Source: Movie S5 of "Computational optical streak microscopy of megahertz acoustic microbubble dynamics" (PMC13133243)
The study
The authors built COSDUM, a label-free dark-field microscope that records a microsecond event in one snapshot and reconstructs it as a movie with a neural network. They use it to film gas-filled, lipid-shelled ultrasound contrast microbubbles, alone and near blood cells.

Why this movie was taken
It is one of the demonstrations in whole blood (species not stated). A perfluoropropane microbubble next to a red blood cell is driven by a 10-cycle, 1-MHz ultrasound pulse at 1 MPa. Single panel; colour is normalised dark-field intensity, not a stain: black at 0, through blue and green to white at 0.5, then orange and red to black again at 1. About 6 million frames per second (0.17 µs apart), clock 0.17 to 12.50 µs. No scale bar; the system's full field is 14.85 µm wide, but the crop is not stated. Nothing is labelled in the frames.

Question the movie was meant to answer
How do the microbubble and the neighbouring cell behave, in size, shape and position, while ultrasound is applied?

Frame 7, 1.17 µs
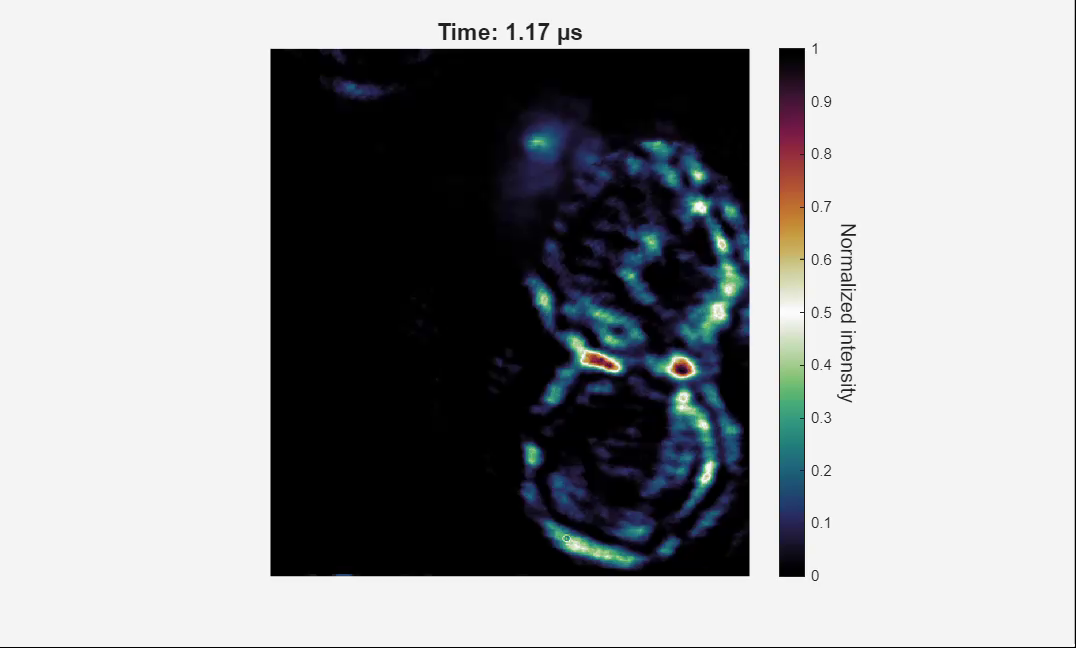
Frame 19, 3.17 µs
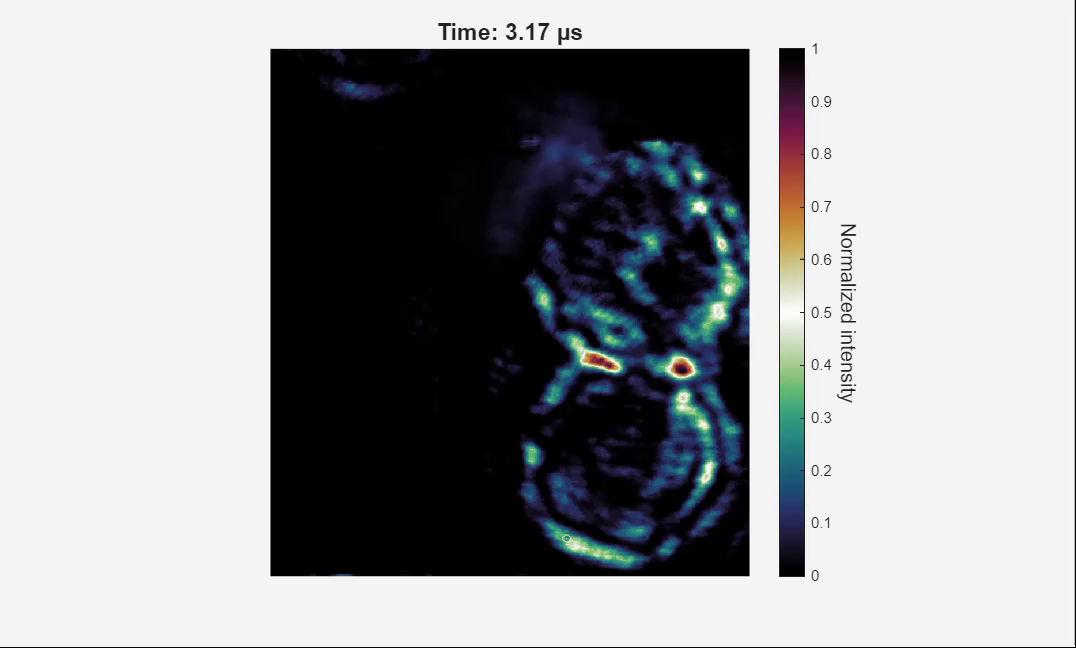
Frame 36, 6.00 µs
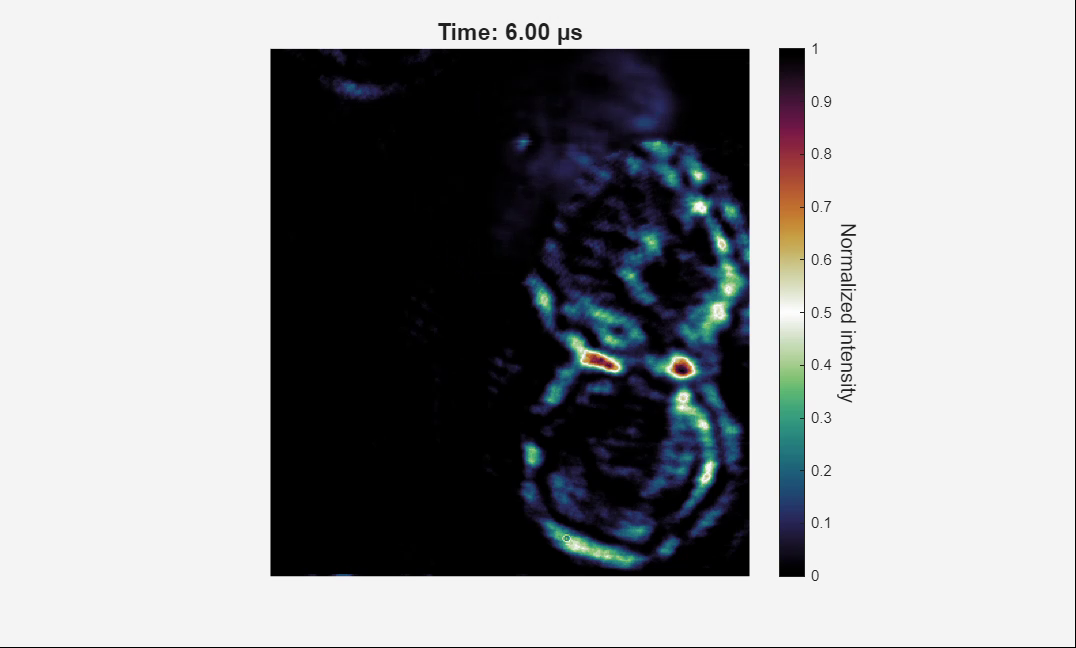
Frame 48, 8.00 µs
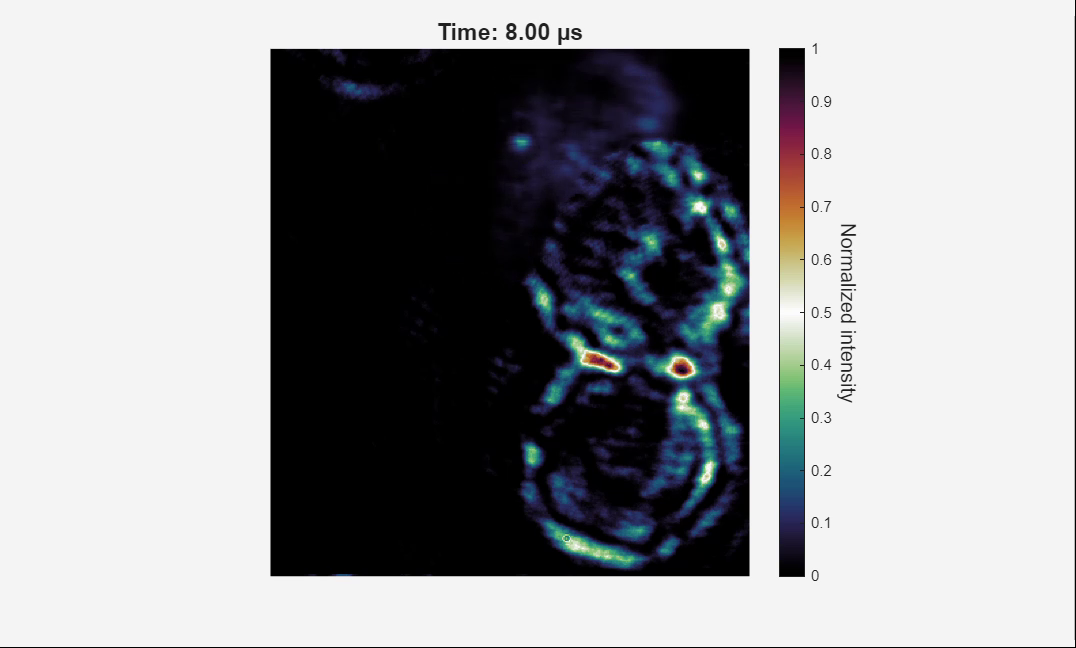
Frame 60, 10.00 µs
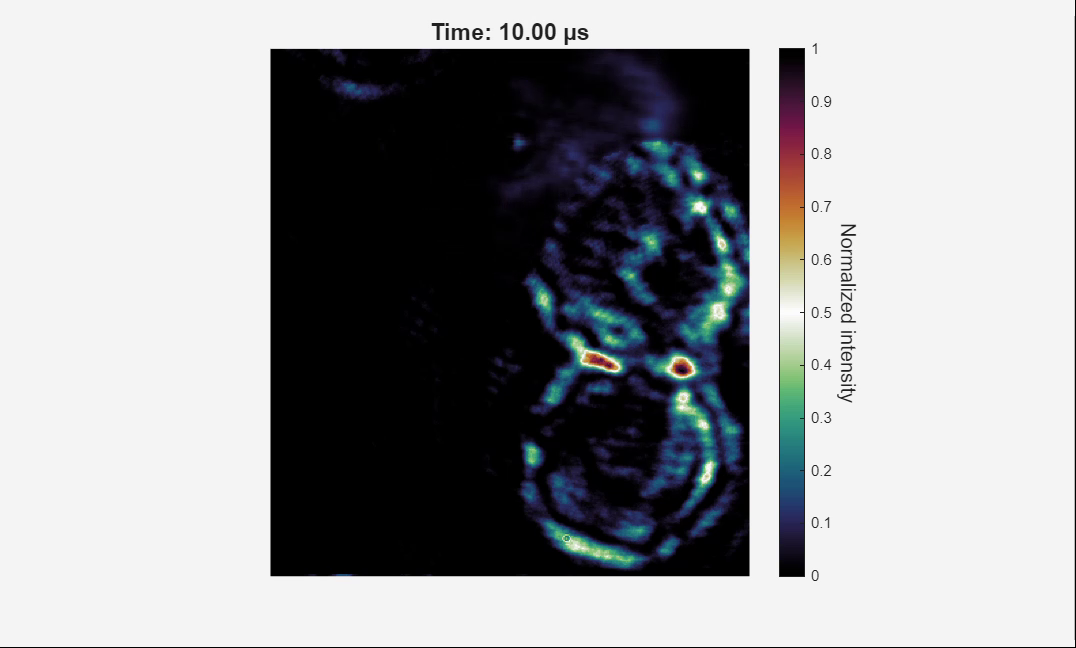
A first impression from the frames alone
The bubble takes the shape of the cell while the cell does not move at all. Seen: the swollen gas forms a crescent that is flattened or concave along the upper cell and largely stops at its outline, yet the outline, internal texture and contact spots stay constant in every sampled phase; the kymograph bands over the cell's top are straight throughout. Known: a red cell is close to plasma in density and shears easily, while a gas surface under tension resists being moulded. In free, incompressible liquid, a bubble growing to radius R from a negligible size displaces liquid at distance r by about R³/(3r²) for small displacements. As an illustration, if R were 3 µm and r 6 µm the displacement would be about 0.25 µm, a few percent of a cell diameter. The movie shows nothing like that. Inference: the network may favour static content, the cell may be attached to a wall, the bubble may lie well out of plane or be smaller than its blur, or the cell may be stiffer on this time scale than expected.

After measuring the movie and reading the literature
Frozen red cell appears to clip the bubble
In this single computed microsecond movie a gas bubble seems to mould itself around a red blood cell that never moves, but the bubble's light is cut off abruptly along the cell in all nine ultrasound cycles, so the sharp border and the cell's apparent rigidity are probably largely products of the image processing.

What would settle this, the raw streak data or reconstructions of simulated moving cells, is not available. The following rests on one movie with one bubble touching one red cell.

A red cell is close to plasma in density, so a bubble swelling by micrometres beside a free one should push it. Here the cell does nothing. The first reader was right about that, and right to suspect the reconstruction.

Registration finds no meaningful 1-MHz motion in either of the two cells, and recovers an injected 0.05-pixel motion. But the video has one keyframe per acoustic cycle, and re-encoding known motions shows that shifts of 0.1 pixel or less are erased, whereas 0.5 pixel survives. The defensible limit is about 10-20 nm on the Fig. 5 scale. An equal-area sphere would push free liquid roughly 0.5 um (inference).

The cell's light does not change either. Its mean differs by 0.01 display units between expanded and contracted phases, against 47 in the bubble. In 9 of 9 cycles the bubble's light swings by 73-180 units just outside the top of the cell and by about 2 or less just inside. Blurring a perfectly sharp edge by the stated resolution would spill at least 10% inward; 0.5% is seen. On the left flank 3.7% is seen against at least 14%. The border is narrower than any free-edge ray in 28 of 29 rays, though sharper than the stated resolution in only 22 of 29.

In the platelet movie the cell moves at 1 MHz by several pixels, and its pixels change as soon as the bubble oscillates, so the pipeline can show a changing cell. Resting objects there are also flat, so flatness alone is not decisive; the missing spill is.

The best explanation is that the cells enter as a static layer, through network bias or processing, and clip the bubble. That mechanism is inferred: the network was trained on everyday video and spherical-bubble simulations, and no masking step was found in the passages read. The concave border along the cell's top therefore cannot be taken as a gas surface, nor the stillness as stiffness. Some shape may be real: the lower lobe dims before it meets the border, and a cell stuck to glass would move less.

The paper presents the moulding as a new physical observation, with contact over about 25% of the cell, without analysing red-cell motion. A direct-camera study saw an attached cell deform by up to 800 nm beside an oscillating bubble. What is added here is a caution about this movie.

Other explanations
1. Real moulding around a cell stuck to glass (about 10% as the main cause). For: shallow film under a cover glass, two touching cells, lower lobe with its own curved tip. Against: adhesion cannot remove optical blur, yet spill into the cell is 0.005 against 0.10 or more predicted at the top. Needs a side view or adherent/suspended comparison; untested.
2. Bubble in another plane or much smaller than its blur, so the cell is hardly pushed (about 25% as a contributor to real stillness). For: diffuse look; a circle through the free edge (R 5.0-5.5 um, residual 6-7 px) would reach far under the cell. Against: overlapping or out-of-focus light should then appear over the cell; none does. The fit is poor and cropped at the top. Depth is untested.
3. Video compression hiding small motion (contributes, not sufficient): erases 0.1 px or less but not 0.5 px.
4. Cell unusually stiff at 1 MHz (under 5%): a stiff free cell would still be carried by the liquid (inference), and PMC10565720 measured up to 800 nm in an attached cell.

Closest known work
Nearest independent paper opened: PMC10565720, direct ultra-high-speed imaging of an MG-63 cell with an attached microbubble; the cell deforms at 1 MHz with the bubble, up to 800 nm beside it and 0-50 nm (noise) elsewhere. Same: a MHz bubble touching a cell. Differs: adherent osteoblast-like cell, direct frames, lower pressure (around 220 kPa), and a cell that moves. PMC13133243 (source, opened): same movie, moulding reported as physical, stillness not discussed. PMC10945333, PMC7605868 and PMC11538675: abstracts only; vessel or hydrogel deformation by bubbles, and image degradation at high compression. What is left as new is only a caution about this one movie, not a biological finding. Seven searches found no other single red cell beside a MHz-driven microbubble.

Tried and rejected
First registration boxes gave an apparent 1-MHz shift of 0.057 px at the left border; the box held bubble pixels and the signal largely vanished with a cell-only mask. The sub-nanometre reading was rejected after the re-encoding test. 'Frozen texture alone proves a static layer' was rejected because resting S4 objects are as flat. 'The border is everywhere sharper than the optics' was rejected: 22 of 29 rays only; the lack of spilled light is the stronger test. Circle completion under the cell was inconclusive. Colour-map inversion was used only for display because the map is dark at both ends; measurements use RGB sums, which are not linear in intensity.

